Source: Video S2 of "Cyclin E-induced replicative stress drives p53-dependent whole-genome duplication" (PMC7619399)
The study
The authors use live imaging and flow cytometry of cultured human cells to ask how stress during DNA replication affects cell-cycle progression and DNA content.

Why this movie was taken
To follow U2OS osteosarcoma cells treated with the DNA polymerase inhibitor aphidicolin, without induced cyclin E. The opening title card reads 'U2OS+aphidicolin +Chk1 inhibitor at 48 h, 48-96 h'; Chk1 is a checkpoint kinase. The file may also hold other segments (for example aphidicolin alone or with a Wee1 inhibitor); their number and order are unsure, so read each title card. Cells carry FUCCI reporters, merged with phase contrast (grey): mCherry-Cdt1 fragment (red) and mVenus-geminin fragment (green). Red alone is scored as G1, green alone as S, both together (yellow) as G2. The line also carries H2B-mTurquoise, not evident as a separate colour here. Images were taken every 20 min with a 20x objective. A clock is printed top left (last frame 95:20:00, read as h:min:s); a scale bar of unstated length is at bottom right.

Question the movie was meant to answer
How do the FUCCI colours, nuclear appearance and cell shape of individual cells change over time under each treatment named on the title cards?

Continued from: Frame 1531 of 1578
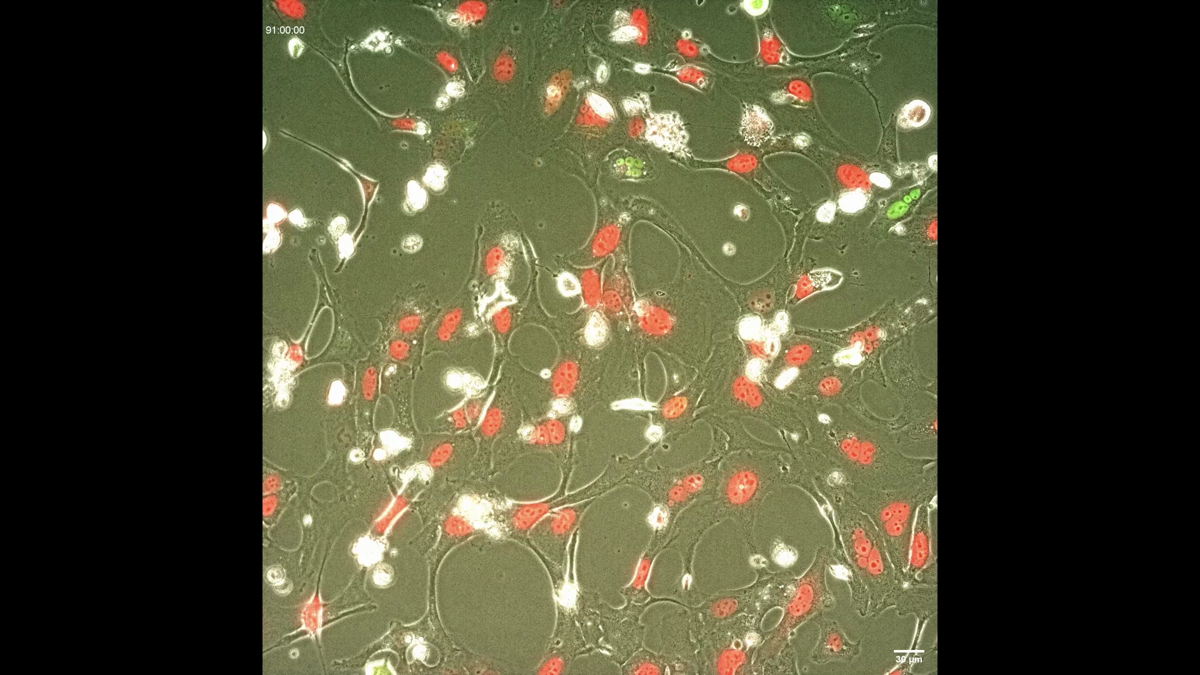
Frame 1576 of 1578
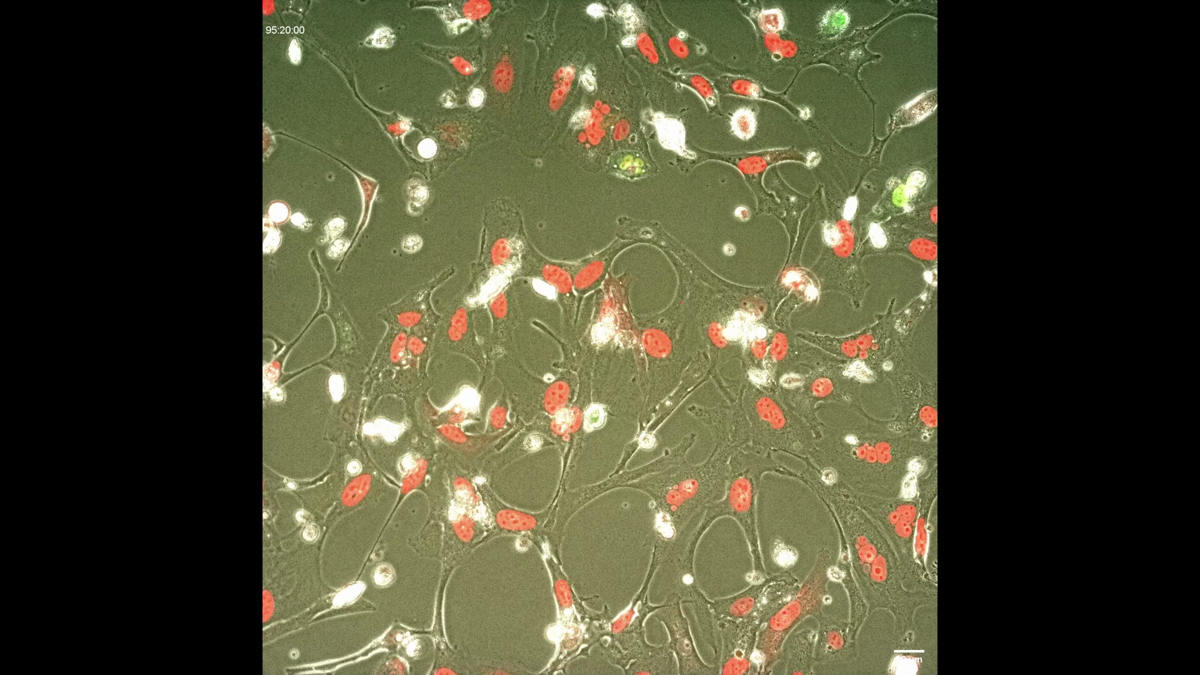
The Wee1-inhibited survivors finish mainly in Cdt1-only states, and some return there after an abortive start. The flat nucleus below centre loses the last of the geminin it had gained and is Cdt1-only by about 92:00. A lobed nucleus near the top behaves the same way: Cdt1-only at 80 h, mixed through about 83–91 h, and Cdt1-only again by the end. Neither lost Cdt1, rounded or divided, so these look like transient APC/C inactivation rather than mitotic bypass from G2; their DNA content is unmeasured.

Cells re-entering S phase do not simply stall. The compact multinucleated cell regains Cdt1 by about 92:40–93:20 and stays mixed to the end. It may be G2-like, or CDK1 may be blocking Cdt1 destruction before replication finishes. The lobed geminin-positive nucleus near the right edge becomes compact beside phase-bright bodies by 95:20, so it may be rounding or dying. A flat, dim geminin-positive cell near the top rounds after 94 h.

Death also reaches Cdt1-only cells: one right of centre rounds by 92:00, swells around a large vacuole, then collapses without rounding ever bringing geminin. Two strongly blebbing cells condense into persistent phase-bright bodies. Cell loss therefore does not require a new mitosis.

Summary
In aphidicolin alone, about four-fifths of U2OS nuclei held geminin at 48:00. Over the next two days most cells came to carry Cdt1 alone; many were seen losing geminin slowly while flat and undivided, and nuclei grew without rising in number. This is the course expected of mitotic bypass.

Chk1 inhibition diverted similar cells into mitosis. About forty were round by 51:40, almost none by 60 h, and nuclei rose from about 150 to 205, now small and Cdt1-only. Some cells later re-entered S phase and a few regained Cdt1, but no second mitotic wave appeared.

Wee1 inhibition triggered rounding within about an hour. Geminin-only cells followed, probably forced from incomplete S phase, and about forty cells were still round at 55:20. Many then slipped into multinucleated Cdt1-only states or died. Some Cdt1-only cells re-entered S phase and rounded again by 74:00. By 95:20 a sparse, mostly Cdt1-only population remained among dead cells.

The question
Largely answered for these fields. Aphidicolin alone (frames 91–526) replaces geminin with Cdt1 in flat, enlarging nuclei, with no more than about a dozen cells round at once. Under the Chk1 inhibitor (frames 619–1051), double-positive cells round early and yield small or lobed Cdt1-only nuclei; frame 751, at 62:40, shows that outcome with scattered S-phase re-entry. Under the Wee1 inhibitor (frames 1144–1576), rounding is prompt and continues from geminin-only cells (frames 1165–1270), with more prolonged rounding, slippage and death.

Each treatment is one field. In aphidicolin alone, 53 of 136 geminin-positive nuclei were followed to Cdt1 alone while flat, but 62 were lost from view. Twenty-minute sampling can miss a brief mitosis, and DNA content is unmeasured.

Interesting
1. Mitotic exit looked slower under Wee1 than Chk1 inhibition: round cells fell from about 41 to 10 between 51:40 and 57:00 with the Chk1 inhibitor, but stayed near 40 until 55:20 with the Wee1 inhibitor. Wee1 may help switch CDK1 off, or cells forced from S phase may hold the spindle checkpoint. The difference is fairly sure, though continued entry contributes; the cause is unsure. Time individual mitoses, adding an Mps1 inhibitor or a low dose of CDK1 inhibitor.

2. Some multinucleated or large undivided Cdt1-only cells lost Cdt1 and gained geminin, and several then regained Cdt1. One, under the Chk1 inhibitor, passed through all three states in about 35 h without dividing. Slippage or bypass may license another S phase, raising DNA content. The reporter sequence is fairly sure; actual DNA synthesis is a guess. Pulse with EdU and track integrated H2B-mTurquoise per cell.

3. Bypass did not wholly stop when Wee1 was inhibited: one flat geminin-only nucleus became Cdt1-only between about 58:00 and 60:20 without rounding in any image. In RPE1 cells, p21 starts such a switch after damage in G2 [PMC12316910]; whether it does so here is a guess. Two late nuclei did something different, gaining geminin for several hours without losing Cdt1 and then losing it again, as if S-phase entry had been aborted. Image every 3–5 min with a CDK activity sensor and tagged PCNA, and deplete p21 or Cdh1.

